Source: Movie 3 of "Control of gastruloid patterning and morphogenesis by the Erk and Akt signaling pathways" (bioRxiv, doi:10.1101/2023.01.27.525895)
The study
The authors grow gastruloids, 3D aggregates each started from 200 mouse embryonic stem cells (E14TG2a line with a Brachyury-GFP reporter), for five days. They use drugs and engineered cells to test what the Erk and Akt pathways do in gastruloid growth and shape.

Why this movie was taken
It is the drug-treated counterpart of Movie 2, acquired simultaneously. Gastruloids were kept in the MEK inhibitor PD0325901 (which blocks Erk activation) from 96 h after seeding, embedded at 106 h in 50% Matrigel / 50% N2B27 medium with inhibitor in the surrounding medium, and filmed from 107 to 120 h. Imaging is transmitted-light DIC with a 20x air objective, in greyscale; no fluorescence is shown. Posterior points to the bottom of the frame. There are three side-by-side panels without labels, presumably three separate treated gastruloids (not stated). One image every 2 min; the printed clock (h:min) runs from 00:00 to 12:58. Scale bar 100 µm.

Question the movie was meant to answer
How do the shape and position of the posterior end of the gastruloid behave over time when MEK is inhibited?

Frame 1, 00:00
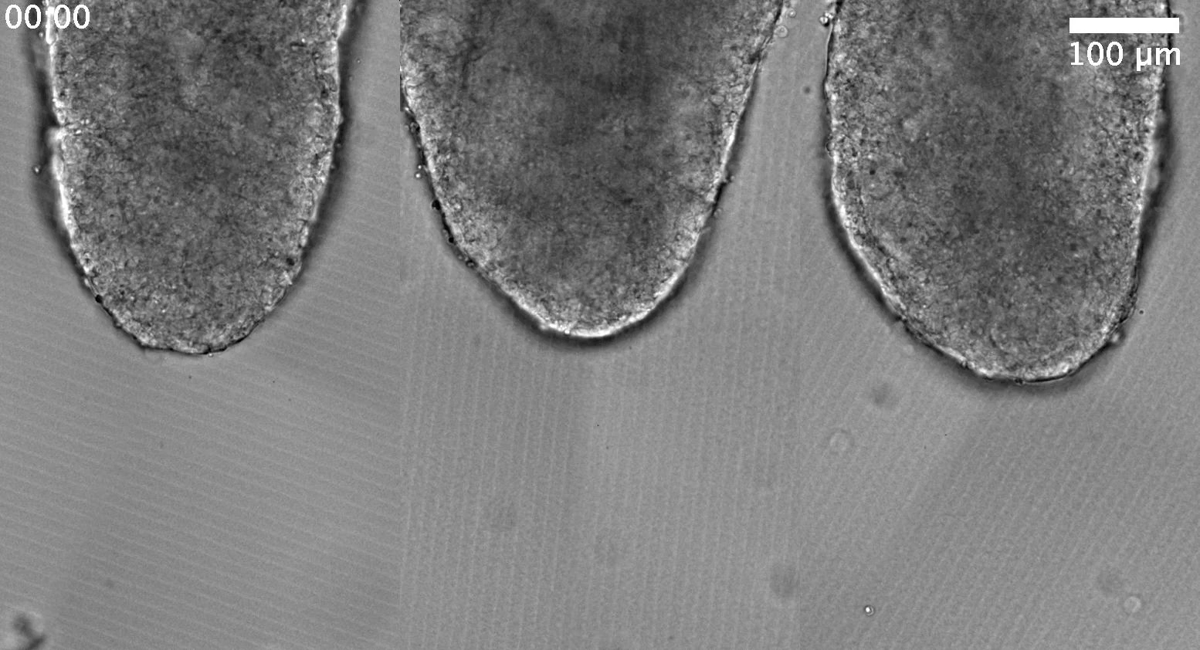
Each gastruloid is a solid aggregate of several cell types that has broken symmetry and formed a head-to-tail axis without extra-embryonic tissue. Its posterior end resembles a tailbud: in other gastruloid work, Brachyury-positive progenitors there sustain Wnt and FGF signalling and supply neural and mesodermal cells as the body lengthens. FGF receptors activate Erk through Ras, Raf and MEK, and Erk can influence fate, proliferation and cell movement. In chick embryos, a posterior FGF/Erk gradient keeps mesodermal cells motile, and this helps drive axis extension. PD0325901 blocks MEK, so the movie asks whether the posterior end can still advance and hold its shape with little Erk activity.

After about 11 h in inhibitor, all three gastruloids still have a coherent, tapering posterior end, roughly 250–300 µm wide behind a blunt, rounded tip. The axis is therefore present despite the drug, though much of it was probably established before treatment. The tissue looks compact, with a continuous, mostly smooth margin and only a few loose cells or fragments on the flanks; its thick core blocks the light, hiding internal organisation. More than 200 µm of cell-free gel lies ahead of each tip, leaving room to extend. One frame cannot show whether they are elongating, stalled or retracting.

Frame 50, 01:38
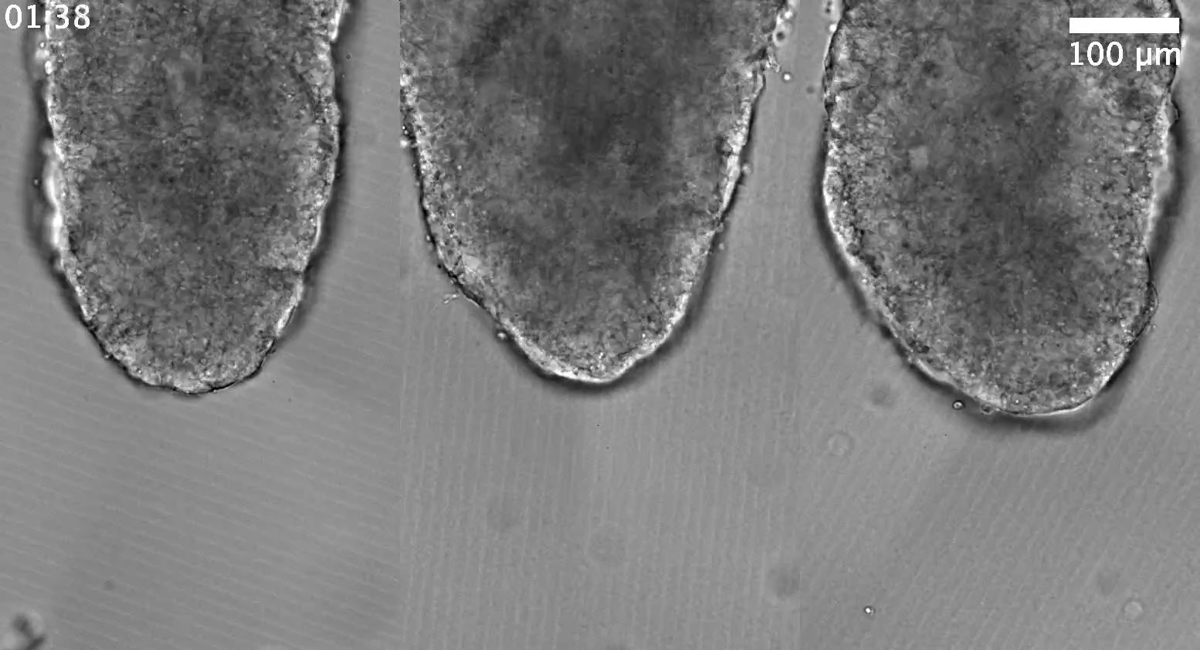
The posterior end is still advancing under MEK inhibition. All three tips push about 30–45 µm into the gel at a fairly steady pace, roughly 20–25 µm/h, while specks in the gel stay in place, so this is movement of tissue and not stage drift. The flanks keep nearly the same width, so the advance is directional and not general swelling.

In the right-hand gastruloid, a pale internal patch some 200 µm anterior to the tip moves posteriorly almost as far as the tip itself. The posterior tissue therefore seems to be carried largely as a block, probably pushed by growth or cell rearrangement farther anterior, though sliding of the whole body cannot be excluded with the anterior out of view. Residual Erk activity or Erk-independent growth, perhaps Akt-supported, could sustain this; whether it is slower than normal needs the untreated movie.

The margin is less even: this gastruloid bulges locally on one flank near the tip, with a small round cell or fragment just outside.

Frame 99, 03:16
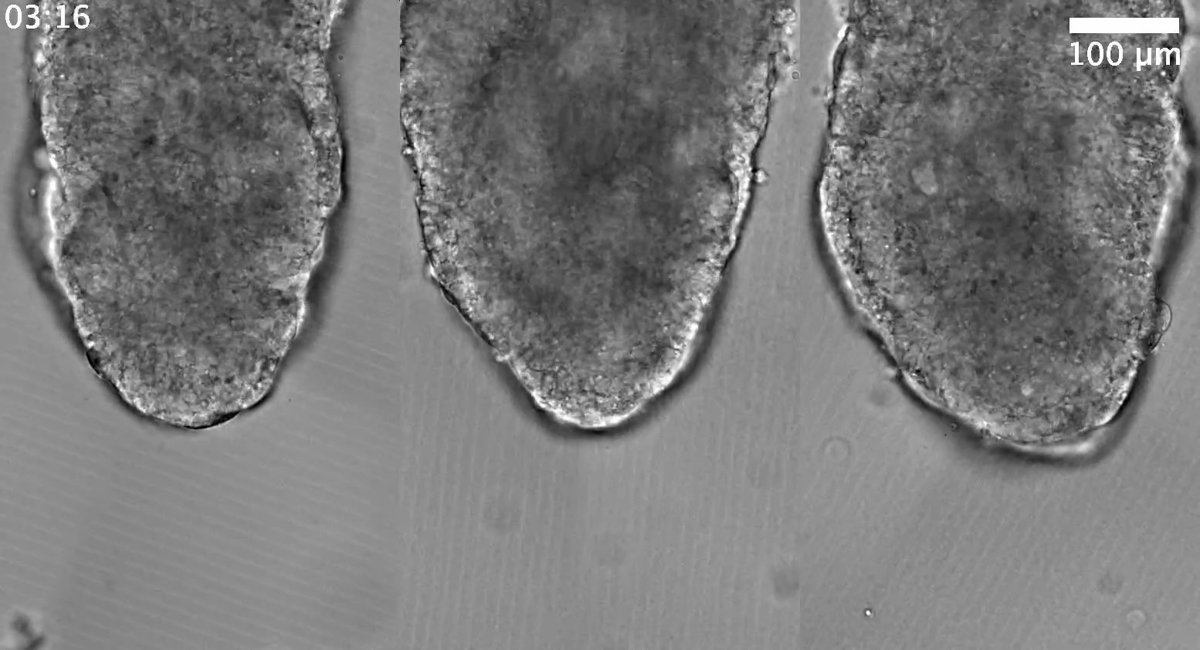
All three posterior ends keep advancing under MEK inhibition, covering another 30–45 µm at about 18–26 µm/h, with no stall or retraction. The axis is now clearly lengthening, but mostly behind the tip. In the middle gastruloid, internal texture within about 165 µm of the tip moves nearly as fast as the tip, while tissue 300 µm anterior moves only about half as fast; the outer two show a similar but gentler gradient. The terminal tissue is therefore carried as a fairly coherent cap, and growth or cell rearrangement probably stretches the axis farther anterior.

The surface behaves differently. A small cell or fragment on the middle gastruloid's flank, well within that terminal region, shifts only about 20 µm while the tip moves about 40 µm. The core therefore probably slides past a surface held back by the gel.

The middle end is slightly narrower at a given distance behind its tip, so some lengthening may come from convergence.

The right gastruloid's pale patch lags its tip, has enlarged and gained a clearer outline, perhaps an opening cavity, although a change of focus could contribute. The flank bulge is now a thin-walled blister, possibly shed membrane or a dying cell.

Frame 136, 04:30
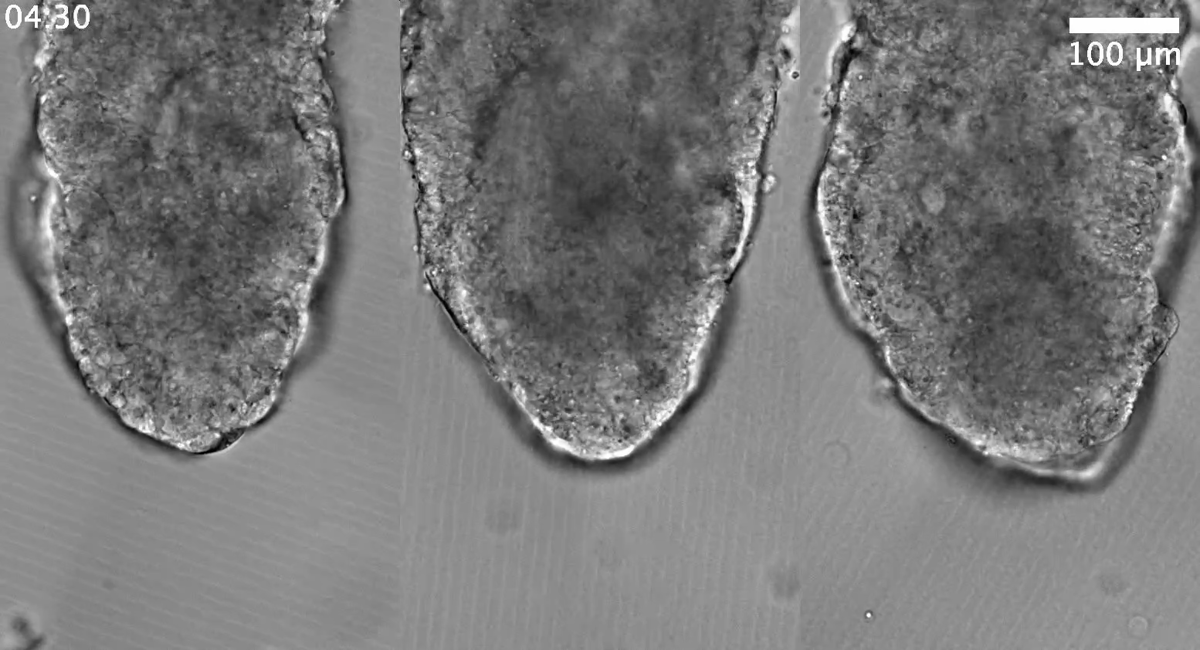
All three posterior ends continue to elongate at an almost unchanged rate, about 25 µm in 74 min (roughly 20 µm/h), so more than 15 h of MEK inhibition has not stopped extension. In the middle gastruloid, core and surface separate further: a rounded cell on the anterior flank moves only about 5 µm posteriorly, while internal tissue at the same level moves about 20 µm and the tip about 29 µm. The core is therefore sliding past its surface, which gel probably holds back, and is also stretching along the axis, because its own speed falls with distance from the tip.

The middle gastruloid also becomes more conical: its tip narrows slightly while the flanks farther anterior spread a little, leaving a shoulder on each side. On one shoulder a thin surface layer now stands apart from the dense core, as expected if an outer layer lags. Convergence of the core may contribute to the narrowing, but individual cells cannot be followed.

In the right gastruloid, the blister enlarges and the adjacent margin indents, so local surface remodelling accompanies elongation. The pale patch moves posteriorly without enlarging, so whether it is an opening cavity remains undecided.

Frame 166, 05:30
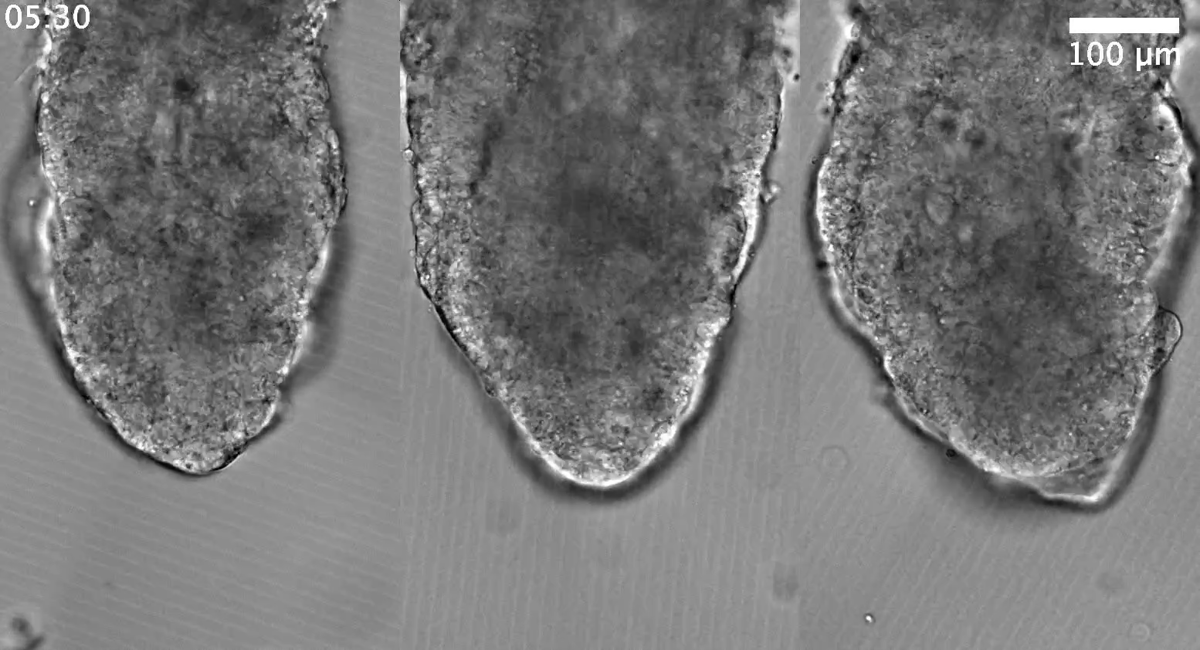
The posterior ends keep elongating under MEK inhibition: all three advance about 16–24 µm in the hour, fastest in the middle. Flank widths barely change, so this is still axial extension. Gel specks ahead of the left and middle tips stay nearly put, but those ahead of the right one shift about 2–7 µm posteriorly by unequal amounts, so that gastruloid is probably pushing or straining its gel.

Lengthening lies some way behind the tip. In the left gastruloid, tissue near the tip moves about as fast as the tip, whereas a pale internal streak about 300 µm anterior travels only about a third to a half as far. In the middle one, the flank cell and one shoulder hardly move while the notch on the opposite flank roughly keeps pace with the tip, so the surface is held back unevenly. The right gastruloid's patch still lags its tip.

The right tip is becoming lopsided: a thin, translucent wedge now extends beyond the dense tissue into a corner. It could be a thin cell layer or a fluid-filled pocket; its advance may not represent growth of the core.

Fine processes begin to project from the left gastruloid's anterior flank, perhaps cells reaching into Matrigel.

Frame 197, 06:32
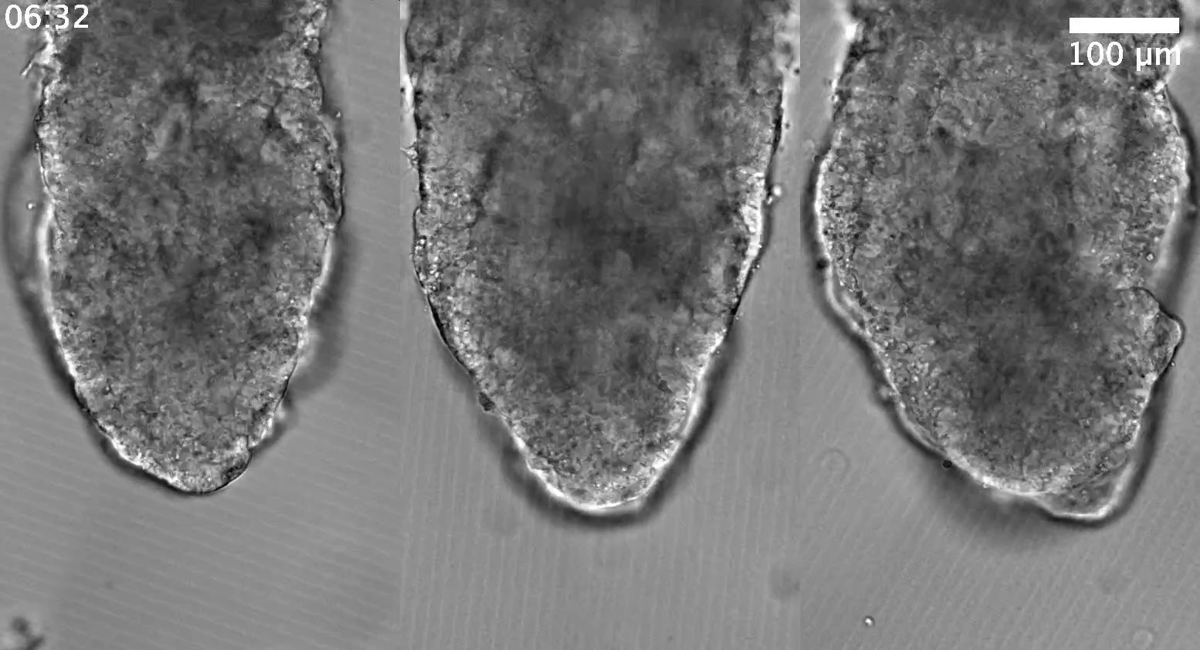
The posterior ends keep extending in the MEK inhibitor, and no tip has retracted. The middle tip gains about 20 µm and the left and right tips about 17 µm each, so the two outer ones are near the low end of their earlier range; one hour cannot establish a slowdown.

In the right gastruloid, textured tissue now occupies much of the translucent wedge, and its sharp corner rounds off. This favours a thin cell layer that is thickening or being filled by cells from the core over a purely fluid-filled pocket, though focus may contribute. Beside the wedge, a broad blurred shadow reaches beyond the sharp edge of the original tip, so part of the axial end is probably growing out of the focal plane. The blister persists. The pale patch has faded, but its outline can still be followed and is stretched along the axis.

In the middle gastruloid, the notched flank smooths out and the end stays narrow, tapering slightly more about 100 µm behind the tip. A dark surface cell or fragment behind the tip advances less than half as far as the tip, and the flank cell farther anterior barely moves, while the core between them keeps nearly the tip's pace. This again fits a core sliding past a lagging surface.

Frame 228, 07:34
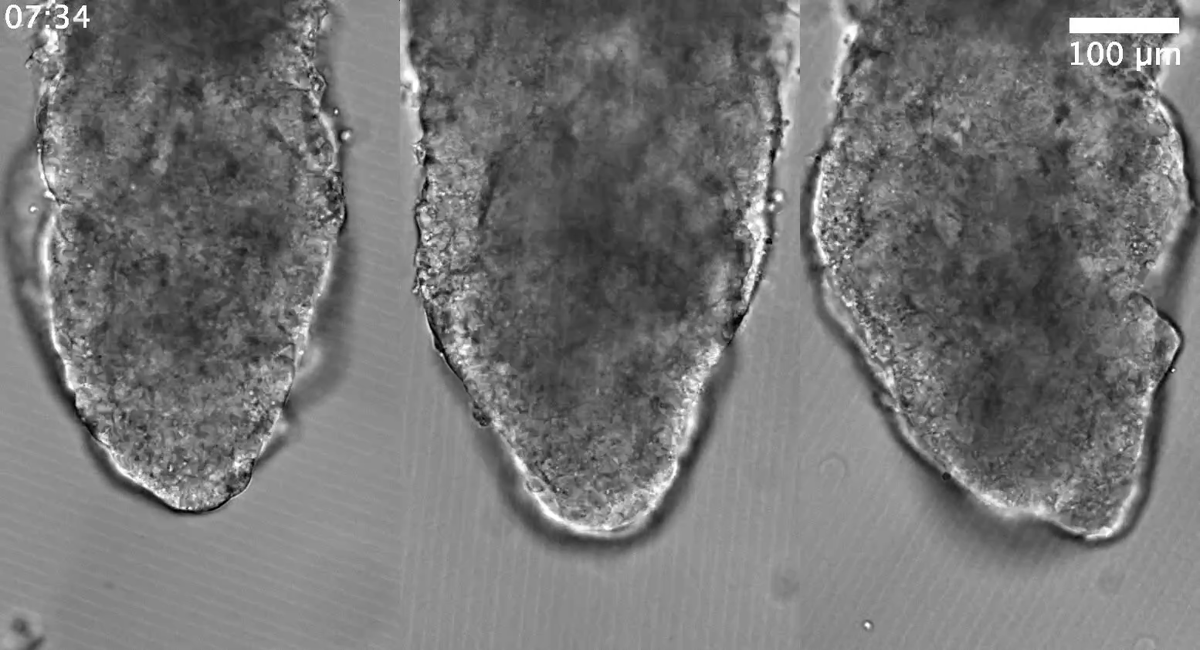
The posterior ends are still elongating about 18.5 h into MEK inhibition. The middle tip gains roughly 20 µm in the hour and the outer two about 16–18 µm, close to the last interval, so no further slowing is evident.

In the middle gastruloid, motion is graded along the surface. A rounded cell at the tip margin moves nearly with the tip, the dark fragment farther back covers about 10–13 µm, and the anterior flank cell only about 5 µm. Internal tissue level with the dark fragment covers almost as much ground as the tip, so the surface probably lags because gel or an adherent outer layer holds it back along the flanks. Internal speed itself falls off farther anterior, where the axis is probably lengthening by rearrangement or division.

In the right gastruloid, textured tissue now fills the former wedge, further supporting cellular tissue over a fluid pocket. The resulting lobe is set off from the original tip by a shallow dip, while the cleft above the blister deepens. The blurred shadow beyond the original tip has advanced about as far as the lobe, so the axial end is probably still extending out of focus beside it. Whether MEK inhibition causes this side lobe cannot be told from one gastruloid.

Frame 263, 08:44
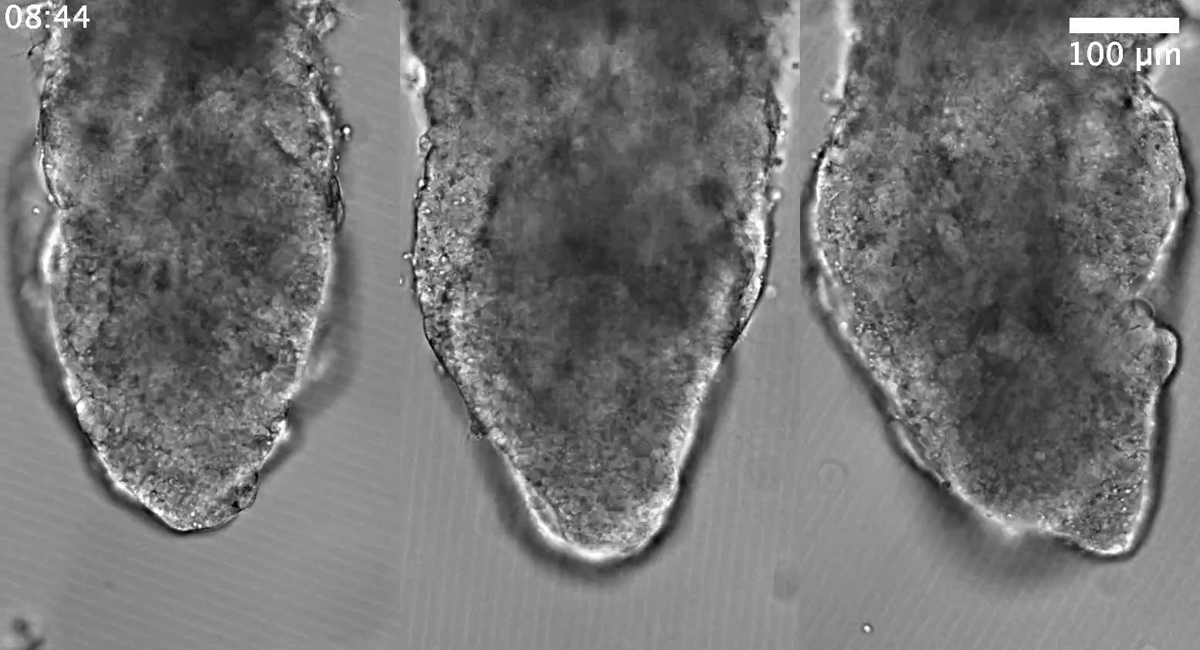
The posterior ends keep elongating nearly 20 h into MEK inhibition. The middle tip gains about 22–24 µm in 70 min (roughly 20 µm/h), the left about 17 µm and the right lobe about 15 µm (near 14 µm/h). The outer two are now below the early 20–25 µm/h, suggesting gradual slowing, though in the right gastruloid the blurred axial end beyond the sharp edge advances a little faster than the lobe, by about 20 µm.

The middle end also sharpens, narrowing by roughly a tenth at 100 µm behind its tip. The cell at the tip margin nearly keeps up with the tip and looks flatter, but the dark fragment behind moves only about 8 µm and the shoulders barely shift, although core tissue at the fragment's level moves about twice as far. The core is therefore emerging as a cone between surface layers that stay behind.

Surface remodelling also continues. A dark-edged cap that already lay against the left tip rounds up into a small cell or bleb, perhaps an extruding or dying cell. The right gastruloid's blister becomes rounder and the translucent dome in the cleft more distinct, consistent with blebbing; its lobe now contains dark granules of unknown identity.

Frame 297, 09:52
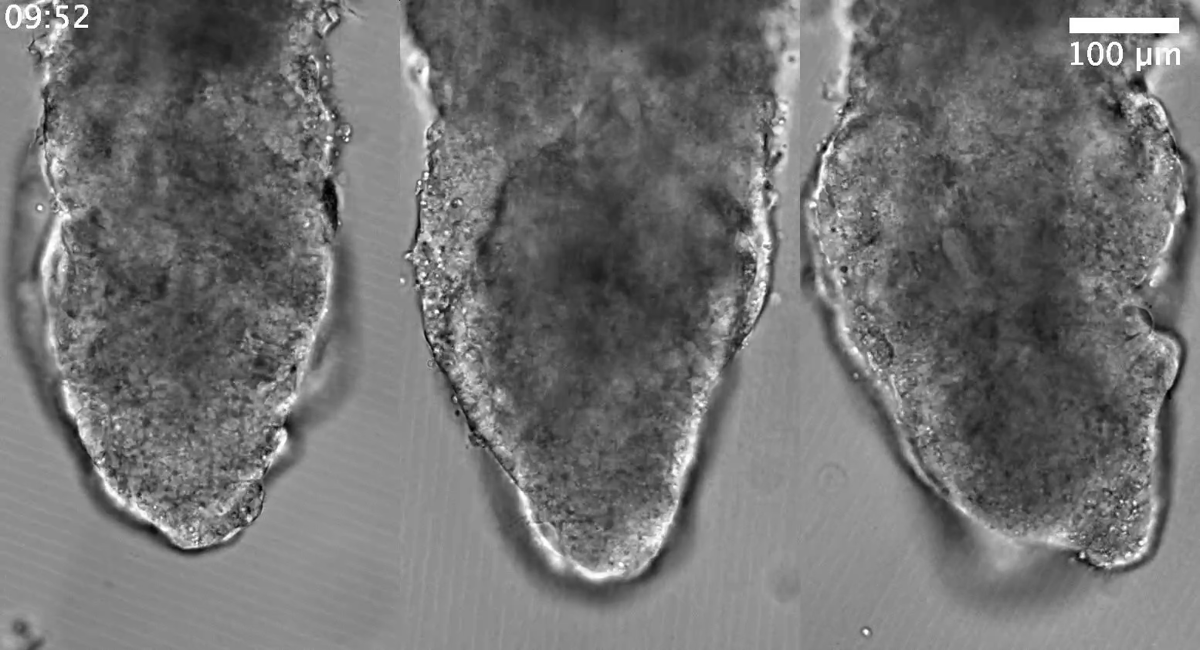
The posterior ends are still elongating about 21 h into MEK inhibition, but more slowly than at first. The left and middle tips each gain roughly 17 µm in 68 min (about 15 µm/h). Untreated gastruloids filmed in parallel slow to a similar pace by this time, so the slowing need not reflect loss of Erk-dependent proliferation or motility; gel resistance or the normal course of extension could cause it.

The right gastruloid now has two posterior ends in view. The sharp side lobe gains only about 10–12 µm, but on the original axis a blurred, rounded dome has become obvious beyond the sharp edge and advances about 20 µm. The main end has therefore probably left the focal plane and is still extending, so the lobe's slow pace understates this gastruloid.

In the middle gastruloid, the cell at the tip margin keeps pace with the tip and rounds up again. The fragment behind gains only about 7 µm, less than half the movement of the core beside it. In the right gastruloid, the elongated pale patch advances about as far as the lobe while surrounding tissue moves about half as far, so it may be a space lengthening along the axis.

The lobe's edge roughens, with many refractile granules, possibly debris or dying cells. The rounded cell or bleb beside the left tip enlarges but stays attached.

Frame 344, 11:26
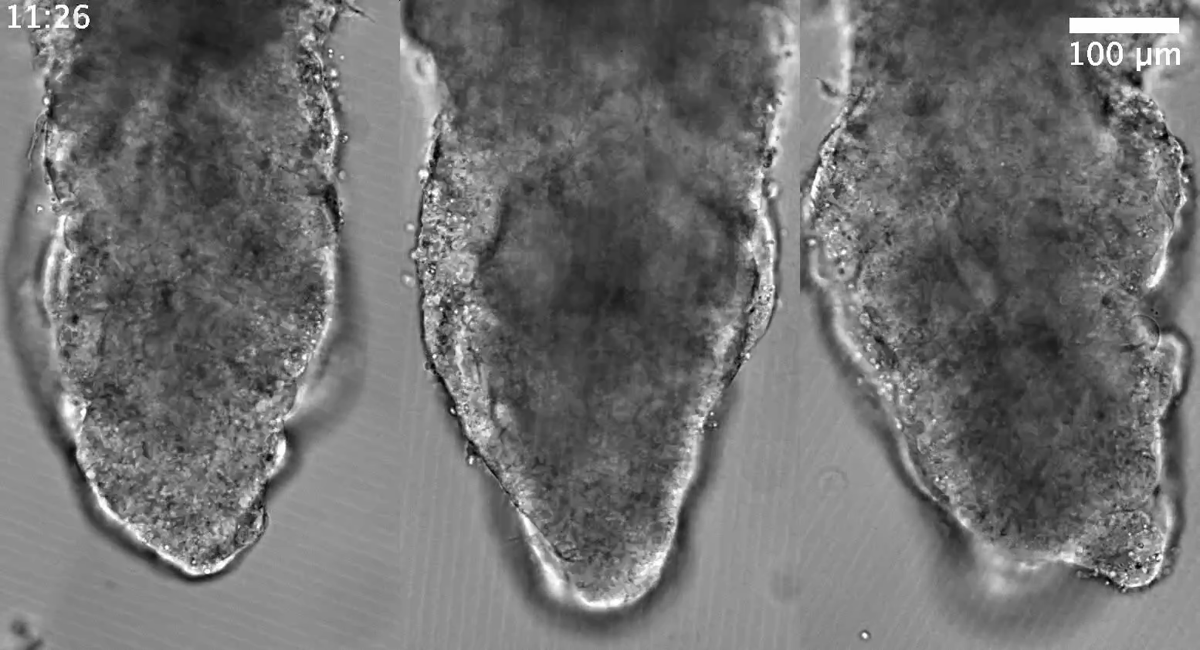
The posterior ends are still elongating more than 22 h into MEK inhibition, and the slowing has levelled off: in 94 min the middle tip gains about 25 µm and the left about 22 µm (roughly 15 µm/h). In the right gastruloid, the blurred axial dome advances about 24 µm and the sharp side lobe about 18 µm, so the main end continues beyond the focal plane and the lobe grows more slowly at its side.

The middle gastruloid keeps tapering. A small cell or fragment that appeared on one flank partway through then moves posteriorly at only about half the tip's pace, and pale surface layers remain along both shoulders while the dense core advances between them, again fitting a core sliding past a lagging surface.

In the right gastruloid, the elongated pale patch lengthens and its posterior end tilts toward the lobe, although nearby tissue moves much less. An internal space is probably extending; this does not show core tissue flowing into the lobe. The opposite flank indents.

Spiky processes have been present on the left gastruloid's anterior flank for hours; a long, thin one now lies alongside it, and a pointed one stands out from the right gastruloid. These may be cells reaching into Matrigel, though strained gel fibres could look similar. The left bleb stays attached and flattens against the tip.

